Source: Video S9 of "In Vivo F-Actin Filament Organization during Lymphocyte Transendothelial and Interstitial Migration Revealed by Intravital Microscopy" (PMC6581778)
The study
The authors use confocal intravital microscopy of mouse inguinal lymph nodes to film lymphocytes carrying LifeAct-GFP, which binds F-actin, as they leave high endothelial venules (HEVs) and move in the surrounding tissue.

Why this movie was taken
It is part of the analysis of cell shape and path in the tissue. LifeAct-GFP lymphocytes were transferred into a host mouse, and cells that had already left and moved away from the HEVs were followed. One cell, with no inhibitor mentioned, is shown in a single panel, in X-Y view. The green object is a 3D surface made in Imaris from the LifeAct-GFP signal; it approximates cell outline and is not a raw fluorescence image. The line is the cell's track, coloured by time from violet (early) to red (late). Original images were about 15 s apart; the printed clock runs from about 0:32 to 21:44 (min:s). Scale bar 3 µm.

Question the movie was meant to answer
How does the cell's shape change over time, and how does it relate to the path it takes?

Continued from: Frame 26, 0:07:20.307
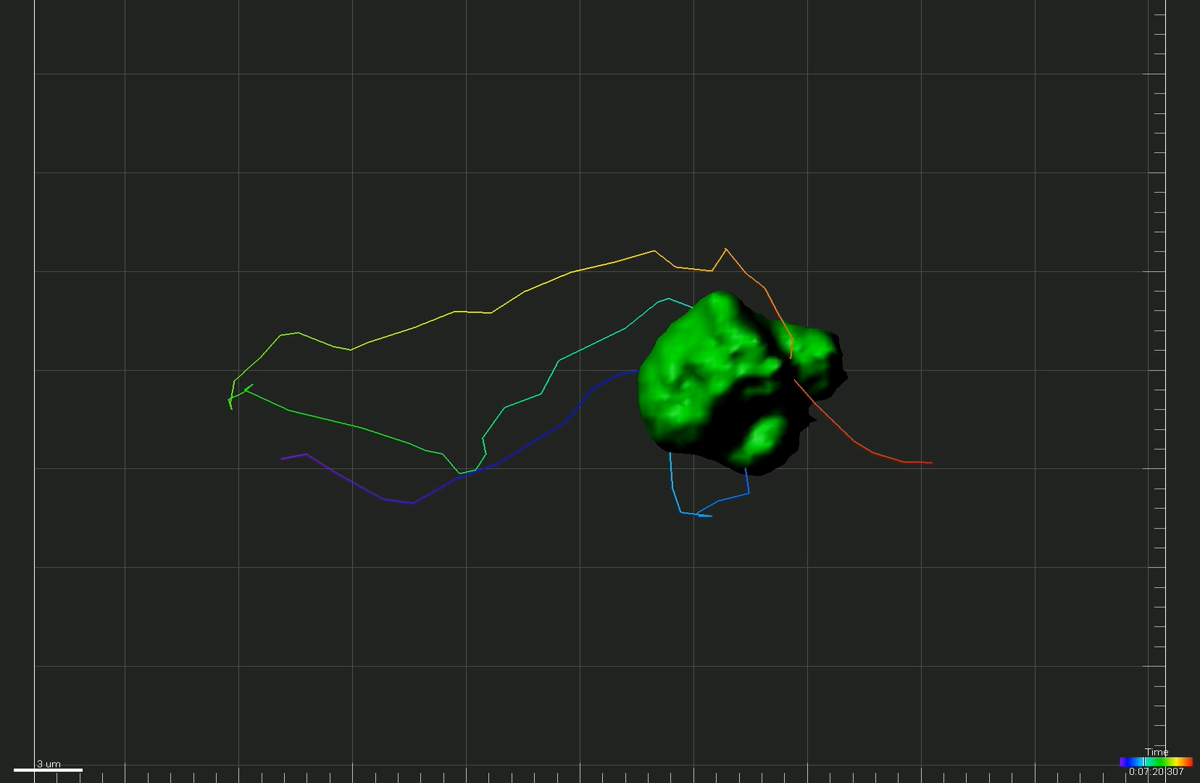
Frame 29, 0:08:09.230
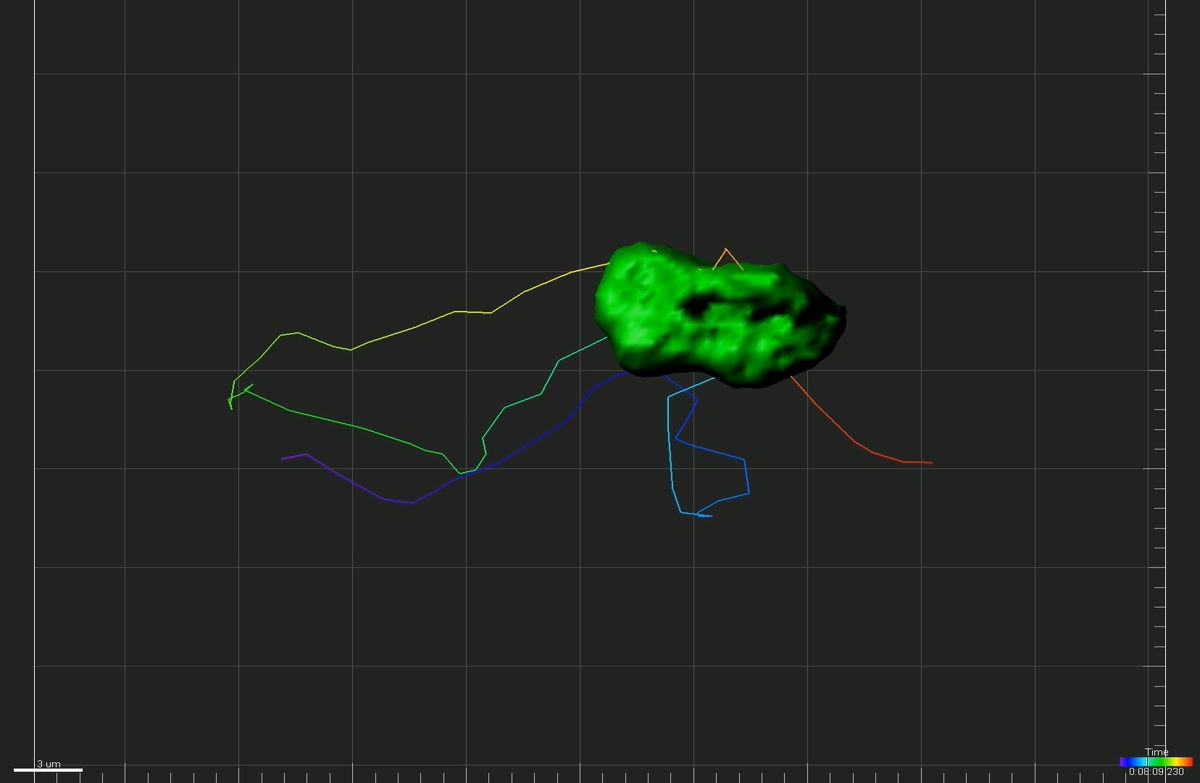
The lymphocyte has repolarised toward the side its track takes next, with a broad front and a tapering rear much like the shape that began its first run. It first filled the groove around the opposite-flank lobe and became compact. A new lobe about 3 µm wide then pushed out roughly 3 µm in 16 s, while the flank facing the old loop withdrew about 2 µm. In the last 16 s the lobe gained another 2 µm and widened to nearly 6 µm, the old flank kept withdrawing, and a small knob at the opposite end was absorbed into the tail. The body is now about 11 µm long.

Cortical contraction probably forced cytoplasm into the narrow lobe, which Rac/Arp2/3-driven growth could then have widened. Expansion beyond a narrow gap between neighbours would look similar.

The body's centre moved only about 3 to 4 µm in 49 s, so stretching again precedes any fast travel. The opposite-flank lobe seen at 7:20 did not become the front, and its side is now the rear.

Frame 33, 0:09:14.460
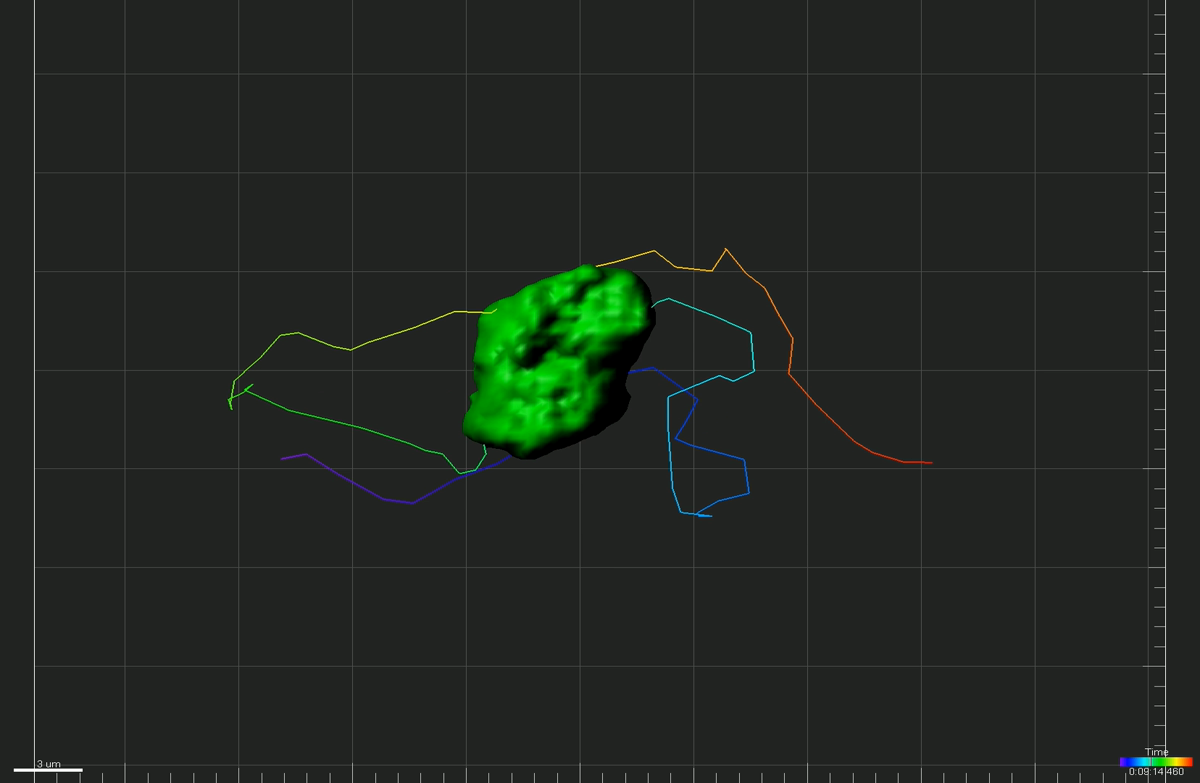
The lymphocyte split its front, then chose one branch, which carries it back toward the tissue of its first run. In the first 16 s the tail withdrew about 3 µm and the broad front became a blunt lobe and a narrower, pointed one, divided by a cleft. Both lasted for 33 s. The initially smaller lobe then advanced about 2 µm and roughly doubled its width while the larger one shrank and was absorbed, leaving a body about 11 by 7.5 µm aligned with the coming path.

The lobes probably competed for Rac/Arp2/3 activity and for cytoplasm pushed forward by myosin II contraction. The cell could also have straddled an unseen neighbour or fibre; in forked microchannels neutrophil-like cells likewise extend into both arms, and move on once one front starts to retract (PMC10150694).

The centre moved only about 3 µm in the first 33 s, then about 5 µm in the next, near 9 µm/min and peaking at about 12. In the last 16 s the rear gained nearly 4 µm, so travel again quickened once one front dominated. The single front described at 8:09 was therefore not stable.

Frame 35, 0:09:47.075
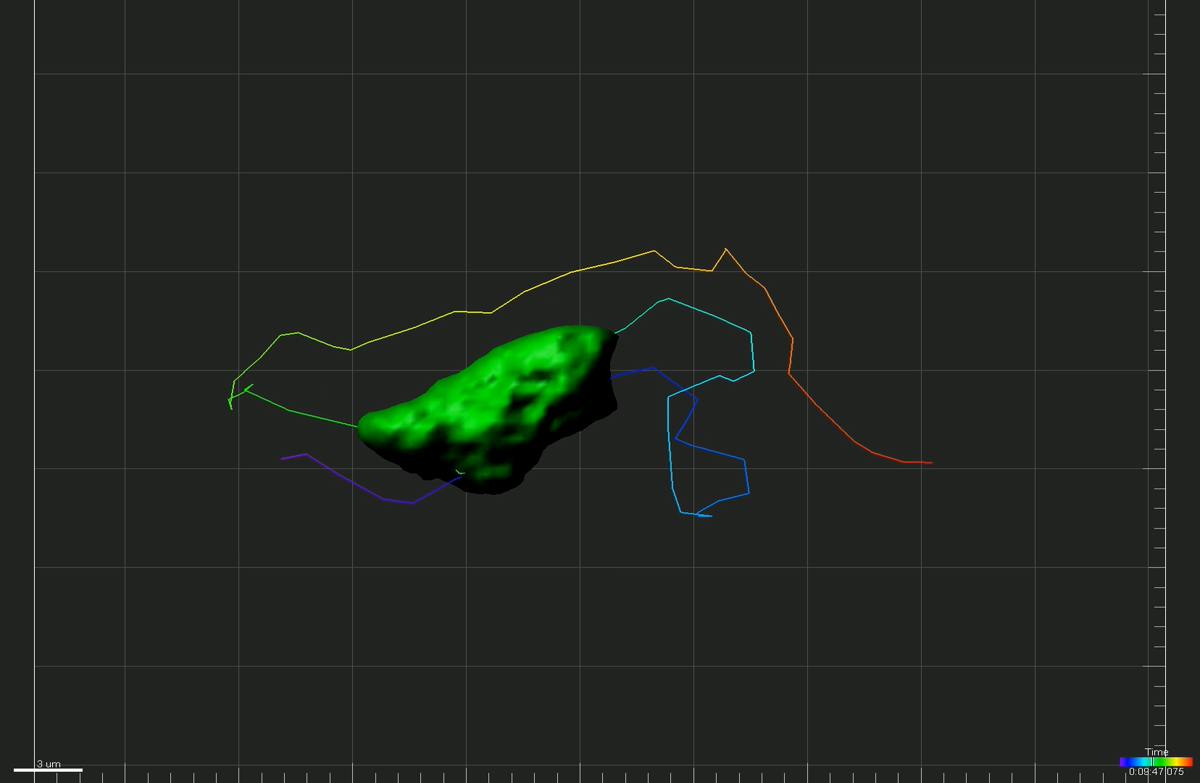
The lymphocyte is extending a narrow leading protrusion into the path it follows next, and its body is being drawn out behind it. In the first 16 s a pointed finger about 1.5 µm wide emerged from the leading end, which advanced about 2.5 µm, while the flank beside it withdrew. In the next 16 s the tip gained nearly 4 µm and veered away from the first-run route, turning the long axis by about 20°, while the rear advanced only about 1 µm. The body is now a wedge about 12 µm long, narrow at the front and broad at the rear, the reverse of its shape on the first run.

Arp2/3-driven growth probably extends the finger, perhaps through a narrow gap between neighbours, while cortical contraction pushes cytoplasm into it. The bulge left on the flank facing the first-run route could be a rival lobe or cytoplasm held back by the gap.

The centre moved about 3 to 3.5 µm, near 6 µm/min, slower than the 9 µm/min just before: the cell keeps travelling while it stretches, but its rear lags.

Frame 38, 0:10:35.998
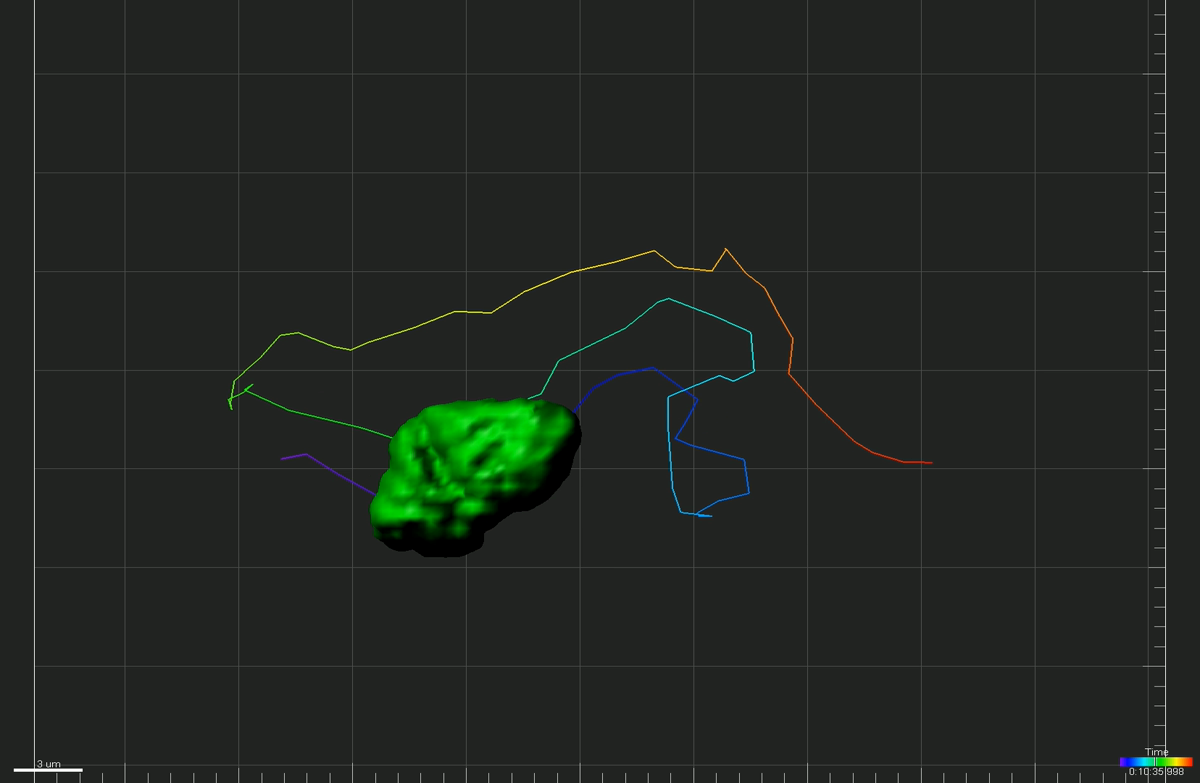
The lymphocyte has abandoned the narrow finger and rebuilt its front from the neighbouring flank bulge, which faces the first-run route. In the first 16 s the finger rounded into a knob without advancing, while the flank beside it filled out. By 10:19 the finger was a short blunt corner and the bulge a distinct lobe, and by now the corner has merged into the body while the lobe has spread about 1.5 µm along the old route. The bulge's edge moved out about 3.5 µm in all and the opposite flank withdrew about 4 µm, leaving a broad body about 11 µm long.

The finger probably met a blocked gap or lost Arp2/3-driven growth, and cortical contraction pushed cytoplasm into the rival lobe. The centre shifted about 3.5 µm, near 4 µm/min, largely sideways to the finger.

The bulge at 9:47 was thus a real rival, and the finger did not lead the next step. The track ahead, however, leaves on the finger's side, so this front may also be temporary.

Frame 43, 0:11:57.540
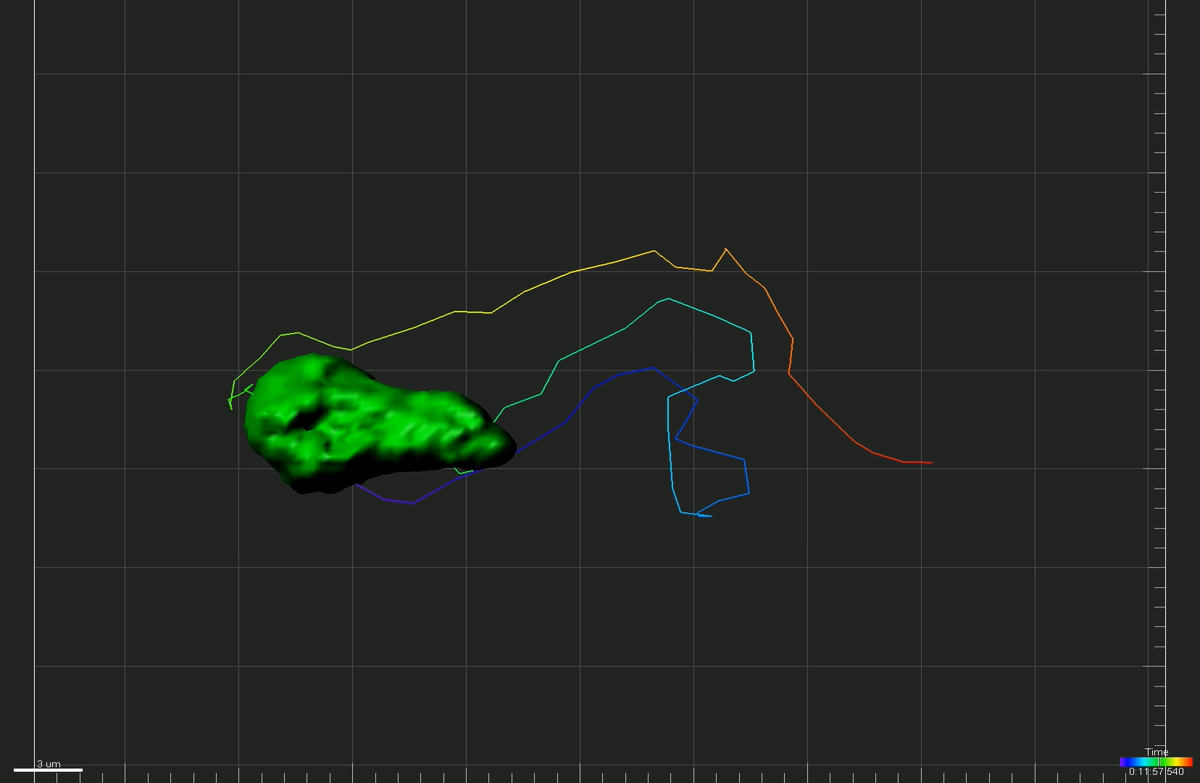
The lymphocyte has dropped the front it built along the first-run route and now moves beside it, led by a new lobe on the side where the finger had been. The older lobe first pushed out a small knob, which had withdrawn by 11:08, leaving a compact body. A blunt lobe then emerged toward the coming path, and by 11:41 the cell was bent, with its old flank still bulging at the rear. In the last 16 s that bulge withdrew about 2 µm and the front widened from about 4.5 to 6 µm, leaving a 12 µm body with a tapering rear.

Arp2/3-driven growth probably sustained the new lobe, while myosin II contraction pushed rear cytoplasm into it. The bend could reflect squeezing around an unseen neighbour.

The leading edge advanced about 1.4 µm every 16 s after 11:08, but the centre quickened from about 3 to 8 µm/min only as the rear emptied. The 10:35 front was therefore temporary, as suspected, and this cell can be long while moving fast when its rear follows.

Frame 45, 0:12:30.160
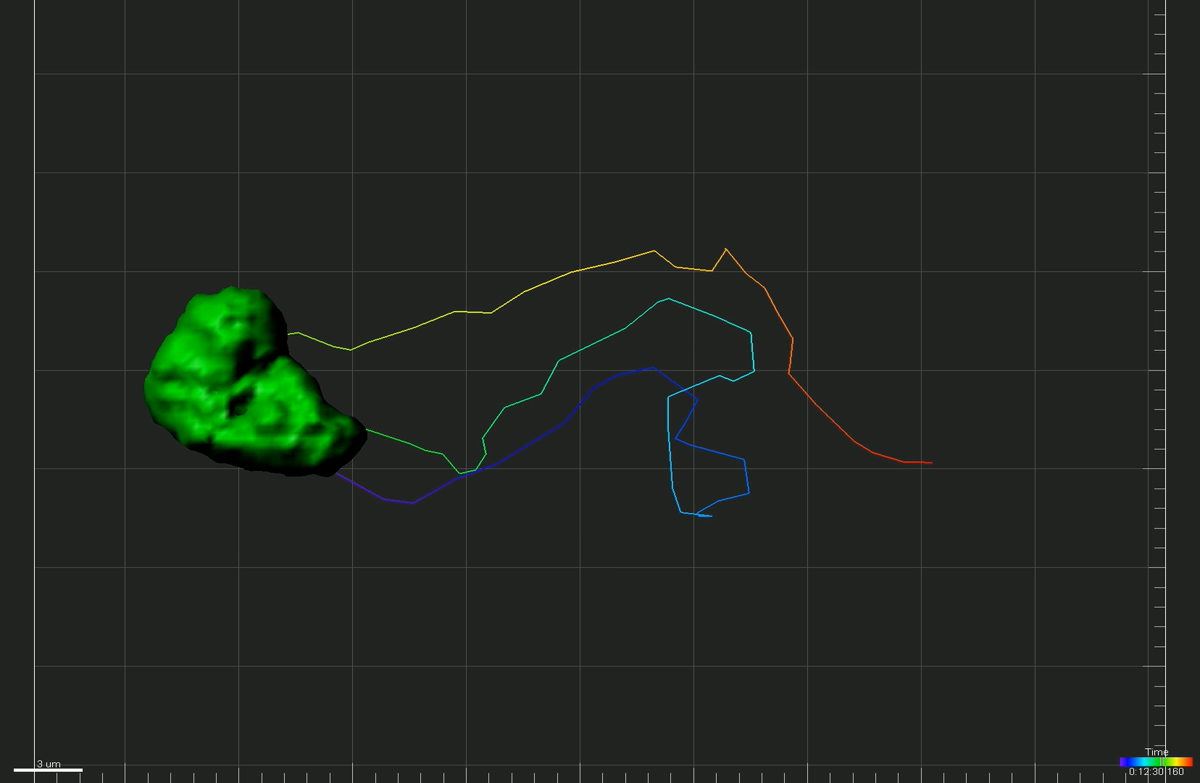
The lymphocyte has completed the step by pulling in its long tail, and has started to bend toward its next turn. In the first 16 s the tail tip advanced about 5 µm while the front gained about 3 µm, so the 12 µm body became a broad mass about 10 µm long. The centre moved about 3 µm, near 12 µm/min, among its fastest steps. Myosin II contraction of the rear probably drove this, sending cytoplasm into a front already held open by Rac/Arp2/3 activity.

In the next 16 s both ends slowed to about 1.5 µm. A blunt lobe about 5 µm wide rose on the flank where the return path begins, with a cleft separating it from the tapering rear, while a short point on the opposite flank withdrew.

The lobe may be a new front, or the cell may be folding around an unseen neighbour. The track becomes tangled here before doubling back, so a pause is likely, and earlier lobes warn against calling this one the winner.

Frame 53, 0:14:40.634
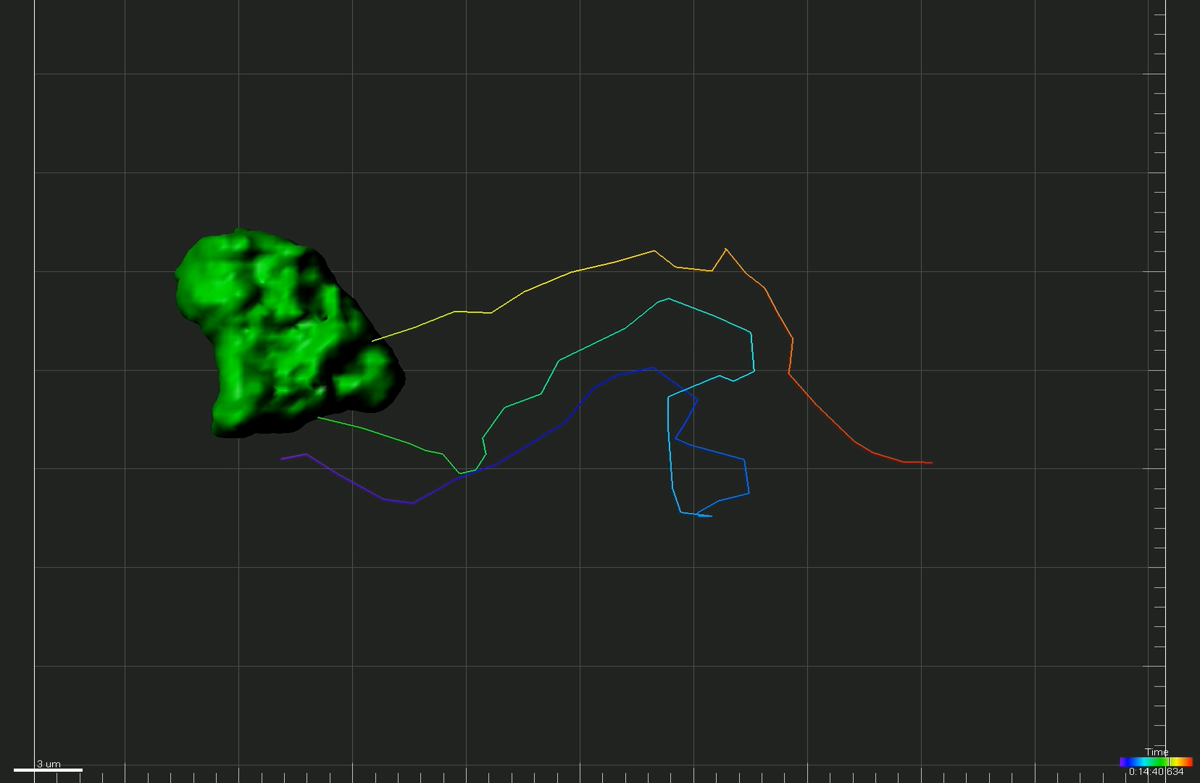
The lymphocyte has paused and rounded up at its turnaround, and is now repolarising for the return. By 13:35 it had absorbed both the tail and the lobe seen at 12:30, leaving a compact body about 6.5 by 9 µm. A point on the return side had come and gone by then, so that lobe was not the winner and the expected pause did occur. Myosin II contraction in the absence of a stable Rac/Arp2/3 front would explain this.

At 13:51 two protrusions flanked a hollow on the return side. By 14:24 the cell had stretched obliquely to nearly 12 µm toward the return path, its centre moving about 2.5 µm in 33 s. In the last 16 s the far end withdrew about 1.5 µm, while a knob pushed out about 2.5 µm on the return side, below the broad lobe.

The centre had shifted only about 1 µm during the first 80 s, so travel again resumes with elongation. The cell also spreads here: its X-Y footprint has grown by about 40% since 13:51 while its depth in the companion X-Z view has shrunk by about a quarter, so part of this stretch is flattening out of depth. The hollow may mark an unseen neighbour; neither lobe clearly leads.

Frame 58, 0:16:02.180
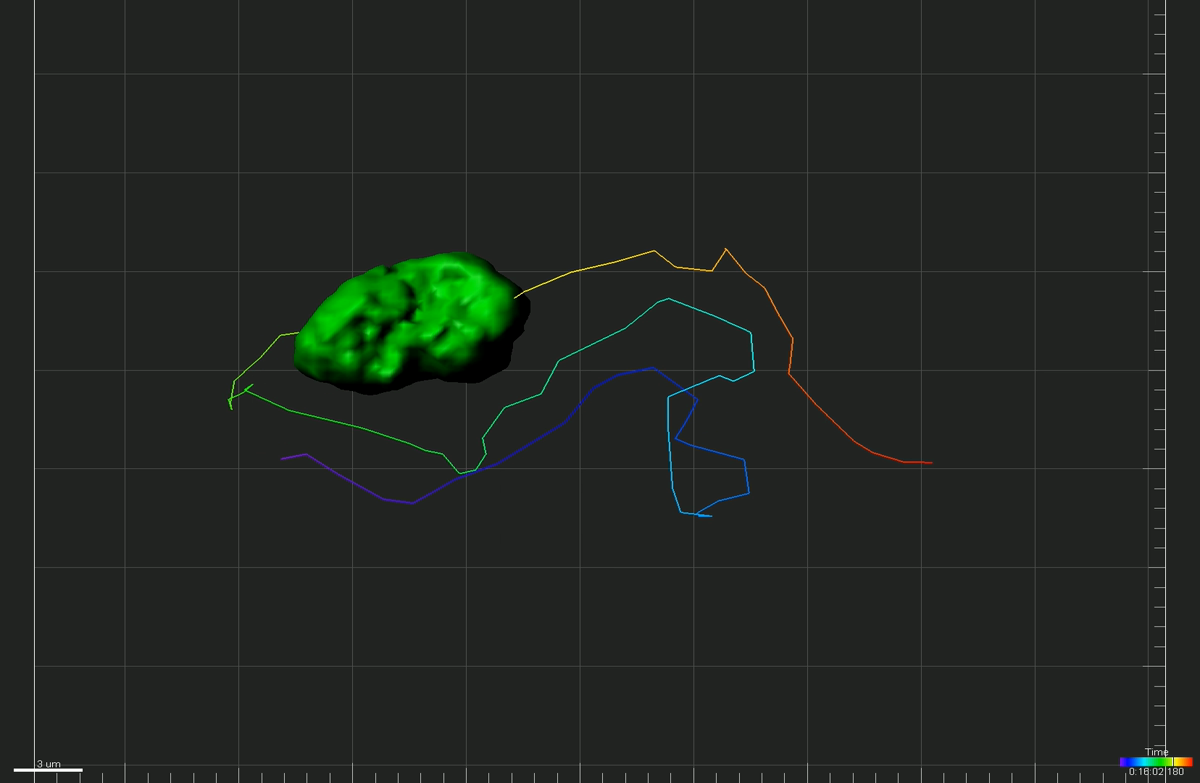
The lymphocyte has resolved its turnaround: the small knob became the front, and the cell is now travelling along its return path. In the first 16 s the knob became a finger about 2 µm wide and shifted onto that path, while the far lobe and rear corner held, giving a three-ended cell. In the next 16 s the far lobe withdrew about 3 µm as the finger widened to roughly 4 µm, leaving two masses joined by a waist, and this emptying carried the centre forward at between 6 and 7 µm/min.

Myosin II contraction probably emptied the losing ends into a front held open by Rac/Arp2/3 activity. The waist could also mark a gap between neighbours.

The front then paused and the pace fell to about 3 µm/min, but the cell broadened behind it and by 15:45 was wedge-shaped with a tapering rear. In the last 16 s the front gained nearly 3 µm and the rear about 2 µm. The cell became a smooth ovoid about 11 by 7 µm, its centre quickening to about 9 µm/min. Fast travel thus again follows once one front dominates and the rear keeps pace.

